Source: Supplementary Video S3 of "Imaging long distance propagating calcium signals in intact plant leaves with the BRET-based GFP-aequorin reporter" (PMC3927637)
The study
The authors express G5A, a fusion of GFP and the calcium-sensitive bioluminescent protein aequorin, in Arabidopsis thaliana. They compare it with aequorin alone and test whether a cooled CCD camera can image calcium in leaves without excitation light.

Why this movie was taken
It tests the reporter in a mature leaf cut from a soil-grown G5A plant several weeks old (Col-0 background, 35S promoter), loaded with the cofactor coelenterazine and kept in a dark chamber. A 100 µL drop of 200 mM NaCl is put on the petiole at 1 min; a "NaCl" label appears at lower left. Panel A (left) is a bright-field view of the leaf; scale bar 1 cm. Panel B (right) is light emitted by G5A in grey scale, brighter when free calcium is higher. Each frame collects photons for 15 s; the clock is min:s, from 00:00 to 07:15 in the usable frames. Playback is six frames per second (×90).

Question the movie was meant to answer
Does light emission from the calcium reporter change in a detached leaf after salt is applied to the petiole, and if so, when and where?

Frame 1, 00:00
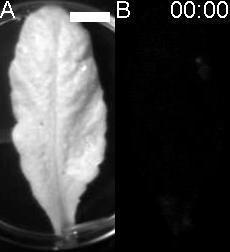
The system is a mature Arabidopsis leaf whose cells make G5A under the 35S promoter, so in principle most tissues can report: epidermis, mesophyll and the veins that run from petiole to margin. Plant cells hold cytosolic free calcium near 100 nM by pumping it into the vacuole, ER and cell wall, where it is far more concentrated, so opening channels gives a fast rise. When calcium binds aequorin, the protein oxidises its coelenterazine and passes the energy to the attached GFP, which emits the photon. Each charged molecule fires once, so light reflects both calcium and remaining charged reporter. Salt on the petiole will impose ionic and osmotic stress at one end, testing whether calcium rises only there or also in the blade, perhaps through the vasculature.

One minute before salt, the leaf is at rest: almost the whole blade is dark over 15 s of photon collection, as expected for low resting calcium. Weak emission comes from a small patch near one margin in the distal half and from the blade base by the petiole. These cells probably have slightly raised calcium from cutting or handling, but locally better coelenterazine loading could also explain it. Because this glow precedes treatment, it is the baseline for judging any response.

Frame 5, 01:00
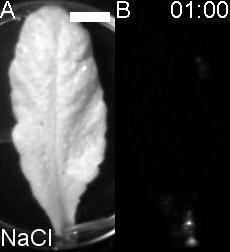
Petiole cells are now raising their free calcium where the salt reached them. Until then the leaf stayed at rest, with only its weak baseline glow; within the 15 s exposure marked NaCl, G5A emission jumps at the petiole in two bright foci, one with a short streak pointing toward the blade. A rise this fast fits calcium channels opening in the plasma membrane, probably followed by release from internal stores. In other Arabidopsis work, hyperosmotic stress opens OSCA1 channels and sodium binding to GIPC sphingolipids triggers calcium influx; 200 mM NaCl could engage both. The drop's touch, or charged reporter from cut cells meeting calcium-rich wall fluid, could also contribute, and this movie shows no water control.

The two foci may be separate responding patches, although refraction by the drop or dish wall could split the light. The rest of the blade has not brightened, and its old marginal patch persists, so the response is still local.

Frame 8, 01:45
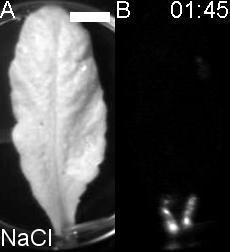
Calcium elevation is now spreading from the petiole into the leaf base as two bands, which follow the tapering margins rather than the midrib. One edge led, its G5A signal lengthening toward the blade by about 4 mm in 45 s. On the opposite side, a leaf-base patch that already glowed before salt had begun to brighten by 01:15. A much stronger burst then struck the petiole about 8 mm below it at 01:30, with the tissue between still dark. By 01:45 that burst had dimmed and the gap had filled, leaving a band up that edge. Calcium may have been pumped back out of the petiole cells, or charged aequorin used up.

Salt diffusion would be far too slow for this. Neighbouring cells may be relaying the rise, as in salt-triggered calcium waves in Arabidopsis roots, or the drop may be creeping along the edges and stimulating cells directly; the marginal route makes wetting plausible. The patch that brightened ahead of the burst means this band did not simply leave the petiole as one front, and the burst's late start could mean a second contact with liquid.

The lower focus noted at 01:00 is probably a dish reflection, since a similar one now accompanies the other side. The distal blade remains at baseline.

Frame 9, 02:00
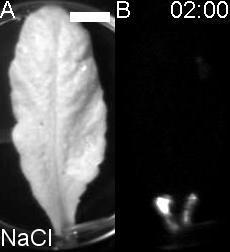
Leaf-base cells along one margin are now undergoing a massive calcium rise, while the petiole cells that fired first are quieting. The weakly lit upper part of the band, about 7 mm from the petiole focus, has become a patch of G5A emission that saturates the display, and the petiole focus below it has faded. About three quarters of this patch is tissue that already glowed before salt, so abundant charged reporter or calcium that was already raised may help make it the brightest site. On the opposite edge the band's base has also dimmed and its tip brightened slightly. Each region therefore fires briefly, and the strongest activity has moved bladeward within 15 s.

The outer limits of both bands have barely advanced, so this is mainly strong recruitment of tissue already reached, not a faster front. Salt solution probably wetted or entered that margin, opening channels in many cells at once; a relayed signal triggering store release could do the same. Fading behind may reflect calcium being pumped out or charged aequorin being spent, which light alone cannot separate. The midrib and distal blade show no new response.

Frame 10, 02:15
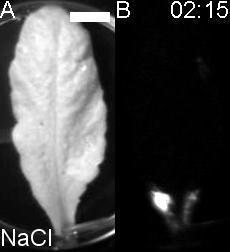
The calcium rise is moving up the leaf base as a travelling zone: cells ahead switch on while those behind quiet. Along the strongly responding margin, the saturated patch of G5A emission has shifted about 1 mm bladeward and outward, and a faint tip reaches roughly 2 mm further. Its trailing side has pulled up slightly, and the petiole tissue below is now nearly dark. The opposite band has dimmed along its length, its tip creeping forward less than 1 mm, so the two sides are responding with different strength.

The main front covers about 0.1 mm/s, still too fast for salt diffusing through tissue but slower than the roughly 0.4 mm/s reported for salt-triggered waves in Arabidopsis roots. That leaves both liquid creeping along the margin and a slow cell-to-cell relay possible. Because the patch stays saturated for a second exposure, cells there are probably still being recruited or holding calcium high. The midrib and distal blade have not joined in.

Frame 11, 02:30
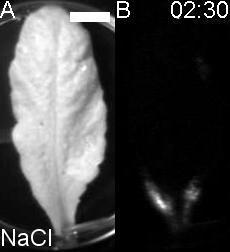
Leaf-base cells along the strongly responding margin are coming down from their calcium burst, while cells ahead on both sides are still being recruited. After two saturated exposures, the broad patch of G5A emission has collapsed within 15 s to a spindle along that edge, and its inner part is now dim. Calcium-ATPases and calcium/proton exchangers may be clearing calcium, but the most strongly activated cells could also have spent their charged aequorin, which high calcium can consume within seconds.

On that edge, a faint tip has moved about 2 to 3 mm further along the margin. The opposite band has advanced similarly, its head brighter and broader while its base dims, so it is no longer stalled. The brightest surviving tissue has stayed at the centre of the old patch instead of moving with the tip, so the single travelling zone described at 02:15 was too simple: a weak front is separating from a local burst that decays in place. Relay and creeping solution both remain possible, and the midrib stays silent.

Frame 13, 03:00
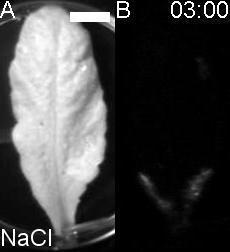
The calcium response is now weakening overall while marginal cells farther up the blade take over from those that fired first. On the side of the big burst, G5A emission has fallen step by step over 30 s and its brightest point has shifted from the old burst site to the tip, where cells only faintly active at 02:30 have brightened. The opposite edge has extended about 4 mm, mostly in the first 15 s, and now equals or slightly exceeds its partner. Its base has dimmed, though a few bright spots persist behind the tip, so calcium recovery there is uneven, or some cells retain more charged reporter.

The advancing tip bends outward as the blade widens, keeping to the leaf outline. This favours solution creeping along the edge, though conduction through marginal tissue would look similar. The dimmer, slowing front may mean diluted salt, a fading relay or poorer coelenterazine loading. The midrib remains silent and the distal patch has not brightened.

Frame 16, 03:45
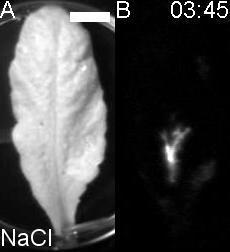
Cells along the midrib have now joined in, and calcium is rising in a branching pattern that follows the leaf's vasculature. A weak streak of G5A emission appeared at 03:30 over about 1 cm of midrib; by 03:45 it saturates just below a fork, with arms running into lateral veins on both sides. Its lower end stays put while the upper limit, judged at equal brightness, advances 5 to 6 mm in 15 s, roughly 0.4 mm/s. That lies within the 0.1 to 0.5 mm/s measured for vascular calcium waves in Arabidopsis seedlings (PMC9586480).

Liquid creeping along the margin cannot explain this, so a second route is needed. The xylem may have carried salt solution in from the cut petiole, or a vascular electrical, chemical or pressure signal may have opened channels, as glutamate receptor-like channels do after wounding in Arabidopsis. The midrib between petiole and streak stays dark, so the trigger may have passed without exciting cells there, or thick tissue or poor loading hides their response. A late start along a vein has a precedent: salt on a cut Arabidopsis cotyledon also set off waves at varying points along veins instead of where it was applied (PMC9586480).

The marginal bands are fading, the one on the burst side almost gone, so the response now centres on veins. The distal patch has not brightened; its small focus has drifted down to about half its starting level.

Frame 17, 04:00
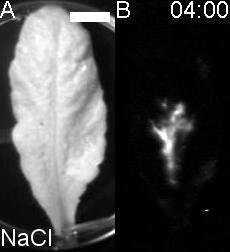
Cells along successive lateral veins are switching on as the calcium rise climbs through the vascular tree. The zone of strongest G5A emission has moved about 3 mm up from below the fork into one lateral arm, which lengthened by 3 to 4 mm. On the other side, the earlier arm has become dimmer and more diffuse, while a new, brighter branch beyond it carries the clear upper limit about 6 mm bladeward. A faint spot already lay partway there, so the front probably moved at 0.2 to 0.4 mm/s. A small separate focus lights near the midrib ahead of it.

That isolated focus suggests the trigger runs ahead of visible calcium, as salt solution or a chemical carried in xylem could; poor loading might also leave gaps. Light spreading between arms may mean mesophyll is joining, or scattering from veins. The midrib's lower limit holds, and the marginal bands fade further. The sharp speck outside the leaf is probably a detector hit.

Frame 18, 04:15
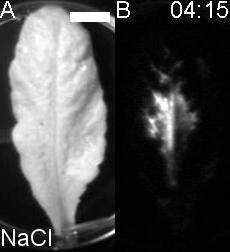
Cells around the midrib, and now in the blade between its veins, are raising calcium over a much wider area. The isolated focus seen ahead of the front at 04:00 has become a saturated patch, and the midrib beside it, largely dark then, now forms a straight bright line. That order supports a trigger moving ahead of visible calcium. New, weaker foci follow vein-like paths farther up, the faintest about 13 mm beyond the previous limit. If they mark one front, it covered nearly 1 mm/s, whereas the connected zone advanced about 5 mm. Salt solution drawn up the xylem or a fast vascular signal could both do this; diffusion could not.

Behind the front, the lower midrib has dimmed. On one side, the first lateral arm has faded near the midrib while patches light farther out, so the response is probably passing from veins into mesophyll. The other side glows more diffusely and weakly, through lower calcium, less charged reporter or scattering.

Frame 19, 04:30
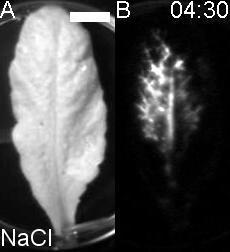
Calcium is now rising through a branching network that fills much of one half of the blade, as lateral and probably smaller veins relay the trigger outward. The weak foci ahead of the front at 04:15 have brightened, several to saturation, so they marked tissue starting to respond. The farthest faint G5A signal has advanced about 5 mm, roughly 0.3 mm/s, so the near 1 mm/s estimate was not sustained; xylem-borne solution or a vascular signal remains possible.

The saturated patch beside the midrib has broken up, while emission has spread outward along its lateral to within a few millimetres of the margin. Dimmer islands between bright strands suggest that responding cells lie mostly along veins, so the earlier spread into mesophyll is less certain. On the other side, fine streaks now show in the glow, so scattering cannot be the whole explanation; that tissue responds weakly or retains less charged reporter. The lower midrib continues to fade.

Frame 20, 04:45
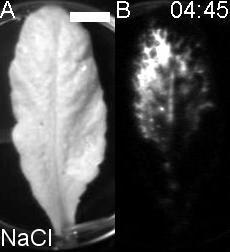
Calcium is now rising through whole patches of the distal blade on one side of the midrib, as the tissue between veins probably joins the network. Separate strands seen at 04:30 have merged into a saturated mass of G5A emission, revising that note's doubt about mesophyll, though saturation and scattering exaggerate the filling. At least one dark island persists, so recruitment is patchy. The distal limit has gained about 3 mm, roughly 0.2 mm/s. The saturated area has about quadrupled while the lit area has grown by only about a quarter, so this interval mainly strengthens a response in tissue already reached, as salt or a signal leaving the veins could do.

Cells behind are quieting: the midrib has dimmed, and its bright lower end has retreated roughly 6 mm bladeward, through calcium removal or spent reporter. On the weaker side, the patch beside the midrib has faded while curved streaks appear farther out, one within about 2 mm of the margin. Their shape fits looping lateral veins, suggesting outward delivery there too, with weaker stimulation or less charged aequorin.

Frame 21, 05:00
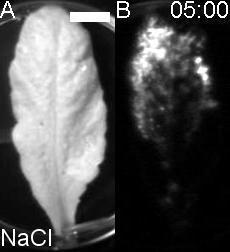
Tissue toward the leaf tip and margins is now carrying the calcium rise, while the midrib and inner blade come down. The main midrib's G5A line has almost vanished. On the strongly responding side, the saturated mass has broken up and emission has moved outward and tipward, its clear limit advancing about 3 mm. The dark island noted at 04:45 has brightened, so cells there had charged reporter and were recruited late, as expected if salt or a signal spreads from surrounding veins into the mesophyll.

On the weaker side, a chain of foci near the margin has jumped to saturation beyond a faint lateral streak, and streaky glow has spread through the distal blade. The chain lies in the marginal patch that glowed before salt, so its strength may reflect better coelenterazine loading or calcium that was already raised; xylem-borne salt collecting at vein endings could add to it. Strong firing there shows that the weak response does not apply to that whole half.

At the leaf base, two faint foci on and beside the midrib have begun to brighten, below the segment that fired at 03:45. This is the first rise there since the marginal bands faded. The quieting elsewhere may reflect calcium removal or spent reporter.

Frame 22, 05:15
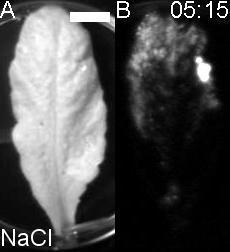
Calcium is falling across most of the distal blade, while one marginal cluster reaches its strongest response and the last tissue near the tip joins in weakly. On the side that had saturated, G5A emission has dropped within 15 s to a mottled grey with a few brighter patches. Rising light at the marginal cluster and at the leaf base shows that this is not a general loss of detection. Calcium export would lower the light, but after such intense firing much of the aequorin there may also be spent.

Across the midrib, the chain of foci has fused into a saturated patch between 5 and 6 mm long. Its cells are still being recruited or held at high calcium, perhaps because they are better loaded or because salt solution collects there; saturation hides its peak.

A faint line now marks about 1 cm of distal midrib, and a curved streak follows the nearby margin. This midrib segment became clear only after neighbouring blade had fired, so visible calcium does not simply climb the midrib before branching; delivery through side veins or delayed midrib excitation could explain it.

Leaf-base cells on and beside the midrib brighten further, and the activity extends toward the petiole into midrib that was dark when the main streak lit. A late, local calcium rise is therefore moving the opposite way from the main wave.

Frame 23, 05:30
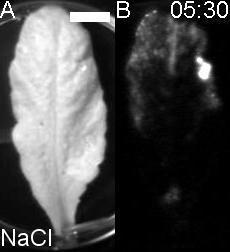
The distal blade keeps coming down from its calcium rise, but the midrib near the tip has not followed it. The mottled G5A emission between veins has roughly halved on the earlier-firing side and dimmed somewhat less across the midrib, whereas the midrib signal has held and now forms a clear line about 13 mm long. Midrib cells are therefore still being stimulated or recovering more slowly, perhaps because bulky tissue responds late or keeps more charged reporter. The line's lower end has not moved, so this segment is not visibly propagating.

A few small foci have sharpened along the margin at the tip, possibly at vein endings where xylem-borne salt would collect. The marginal cluster is saturated for a third exposure, though its saturated area has shrunk by about 40 per cent. Its cells have not exhausted their aequorin, so sustained calcium entry, staggered recruitment or richer loading must prolong the light there.

The leaf-base response is now at its strongest, roughly two and a half times its level at 04:45, and its foci have closed into one patch on and beside the midrib. It is small and has crept only millimetres toward the petiole. A separate trigger from the salted end or a slow spread from the midrib above could explain it.

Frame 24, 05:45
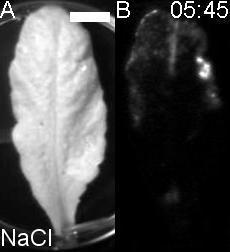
The blade between veins continues to come down from its calcium rise, leaving activity mainly in the leaf margin, the distal midrib, the marginal cluster and a small leaf-base focus. The mottled G5A emission has dimmed on both sides, while the midrib line loses only about 15 per cent and keeps the same lower limit, so its slower recovery now spans several exposures.

At the tip, the separate marginal foci have joined into a thin line about 5 mm long, and a similar line now follows the edge lower on that side. The tip line is still brightening while the blade behind it halves, so these edge cells are responding late and not merely standing out. Its continuity points to a marginal vein or the file of elongated edge cells, rather than only the scattered vein endings suggested at 05:30. Xylem-borne salt probably reaches this edge last, although seeing a curled rim edge-on could sharpen the line.

The marginal cluster has passed its peak: its fused patch breaks into a few bright foci around a dimmer centre. Cells there are declining at different rates, through calcium removal or spent aequorin. The leaf-base focus has also begun to fade, its upper part first.

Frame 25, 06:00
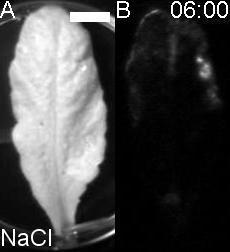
The calcium rise is now ending in the slowest tissues too, and no new tissue is being recruited. The distal midrib, which had held nearly steady while the blade declined, has lost roughly half its G5A emission within 15 s, and its end nearest the tip has almost merged into the background. Its cells were therefore delayed rather than permanently raised. The marginal cluster has fallen below saturation throughout, leaving a small focus beside a ring of spots. These keep their positions, so the cells are decaying in place and the signal is not moving on. The leaf-base focus is fading as well.

The thin line along the tip margin has dimmed less than the blade behind it, consistent with late stimulation of edge cells. Uneven fading argues against a simple loss of detection. The dimming could come from calcium pumped back into stores and the cell wall, or from spent aequorin. Discharging the remaining reporter at the end would separate them; without that, dark tissue cannot be called fully recovered.

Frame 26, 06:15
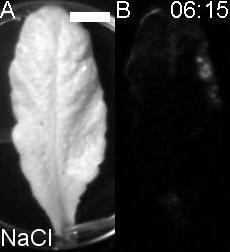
The late-responding cells keep coming down from their calcium rise, and the marginal cluster has now joined the decline fully. Its G5A emission has dropped by about a third in 15 s, from bright spots to a grey patch, with the focus and ring still in place, so these cells are fading where they fired. The distal midrib has lost about half and is barely visible, ending its delayed response. Edge cells have also faded, leaving a short line clearest at the tip.

Light falls faster than calcium because aequorin's output depends steeply on calcium, so a modest drop through pumping could suffice; spent reporter would add to it. The weaker spots just basal to the cluster have dimmed in the same proportion, so both groups of cells are recovering or running down at a similar rate. The leaf-base focus is still about twice as bright as that tissue was before salt, so its late rise has not quite ended. A very faint oblique streak in the mid-blade is the fading remains of activity already present there at 05:45, probably along a lateral vein, and is not a new response.

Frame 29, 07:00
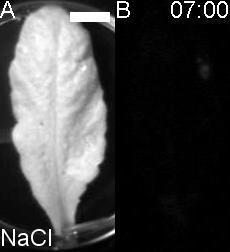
Nearly all leaf tissue has now ended its visible calcium response, with the marginal cluster the last to go quiet. Its G5A emission has fallen gradually over three exposures to a faint smudge, still made of the same focus and larger patch, so these cells are decaying in place. The larger patch remains about twice as bright as before salt. The distal midrib was nearly lost by 06:30 and the tip margin was reduced to a trace by 06:45. The spots basal to the cluster have also vanished, before the cluster itself, although the two had faded in step at 06:15.

The late leaf-base response has ended: light there is back to about the faint glow present before salt. That tissue fired strongly at 02:00 and again weakly around 05:30, yet still emits at its old level. Some charged aequorin therefore remains, and spent reporter cannot be the whole reason for its fading.

The oblique mid-blade streak persists at the limit of detection, most visible at its outer end, and its line fits a lateral vein finishing slowly.

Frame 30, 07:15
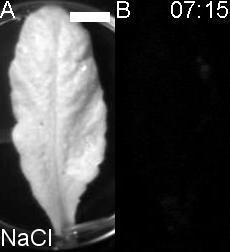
The leaf has almost returned to darkness about six minutes after salt, and no tissue shows a clear new response. The marginal cluster keeps fading in place: its small focus and larger patch of G5A emission are dimmer than at 07:00 but still separate. Its focus is now about as bright as just before the vein response began, and its patch only slightly brighter. These cells still hold charged aequorin after their intense firing, so falling calcium probably accounts for much of the fading here, though fewer charged molecules at slightly raised calcium could give the same light.

Faint mottling persists in the leaf base at its pre-salt level, so charged aequorin remains there as well. A trace of the oblique mid-blade streak still lies where it was at 07:00, but it is close to the noise.

Over the movie, calcium emission rose at the petiole, then along the basal margins, and later through the vein network into the distal blade, with a small late rise on and beside the midrib at the leaf base, each region transiently. Salt carried in xylem and a relayed vascular signal both remain possible.

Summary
Throughout this leaf, 35S-driven G5A turns free calcium into light: calcium binding makes aequorin oxidise its coelenterazine, and GFP emits the photon. Each charged molecule fires once, so light reports both calcium and remaining reporter. At rest (00:00) only the leaf base and a small distal marginal patch glowed. Petiole cells brightened at 01:00 with salt, and by 01:45–03:00 the response had climbed both basal margins. From 03:30 it appeared along the midrib, then passed through lateral veins and probably into mesophyll between them (04:00–04:45). Tissue near the tip and margins responded at 05:00–05:45 while inner tissue quieted, and a small second rise on and beside the midrib at the leaf base peaked at 05:30. A marginal cluster stayed saturated longest, and almost all light had gone by 07:15. The response crossed over 5 cm in about four minutes, roughly 0.2 mm/s overall; the vein stage alone ran at about 0.2 to 0.4 mm/s, too fast for diffusion and within the range for vascular calcium waves in Arabidopsis seedlings, where bulk flow of a channel-activating chemical is the proposed carrier (PMC9586480). Xylem-borne salt or a vascular signal probably carried it here, opening calcium channels locally. Calcium export and reporter consumption could both explain the fading, but the two areas that glowed before salt ended near their earlier brightness, so reporter was not exhausted there.

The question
Yes: emission changes strongly after salt, transiently and in sequence. It appears at the petiole at 01:00, along the basal margins at 01:45–03:00, in the midrib and laterals from 03:30, across the distal blade at 04:15–05:00, and at the tip and margins by 05:15–05:45. The frames at 00:00, 02:30, 04:30, 05:30 and 07:15 show this well. A second leaf treated the same way (Supplementary Video S4) repeats the order, petiole and margin first, then veins, but its vein response starts only at 06:00 and mainly in one half, with another wave later. The order is therefore reproducible, while the timing is not. Neither leaf has a water or osmotic control, so sodium, osmotic stress, touch and wetting cannot be separated. Without a final discharge, emission cannot be converted to calcium concentration.

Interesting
First, tissue that glowed before salt fired hardest. The late marginal cluster sits on the pre-salt marginal patch, and the burst at 02:00 lies mostly on the pre-salt patch at the leaf base. The match is clear; better loading, local injury or already raised calcium are guesses. Full discharge, GFP imaging and damage staining would test them.

Second, the marginal response nearly faded before the midrib lit, the midrib next to the petiole stayed dark, and isolated foci later appeared ahead of the connected front. Two delivery routes are likely, with the trigger outrunning visible calcium; its identity is uncertain. Dye-labelled salt, water and sorbitol drops, altered transpiration, and glr3.3 glr3.6 mutants could separate flow from signalling.

Third, some tissues respond late. The distal midrib became clear only after neighbouring blade had fired, and stayed bright while that blade dimmed (05:15–05:45). At the leaf base, activity on and beside the midrib crept toward the petiole by about 3 mm in a minute, opposite to the main wave and far slower. I am fairly sure of both orders, and the second leaf also ends with a distal midrib line and a focus creeping down the basal midrib. Late delivery, slower calcium clearance or more charged reporter could explain the midrib; a slow local spread or a second, failed wave could explain the base. A ratiometric calcium sensor would help decide.

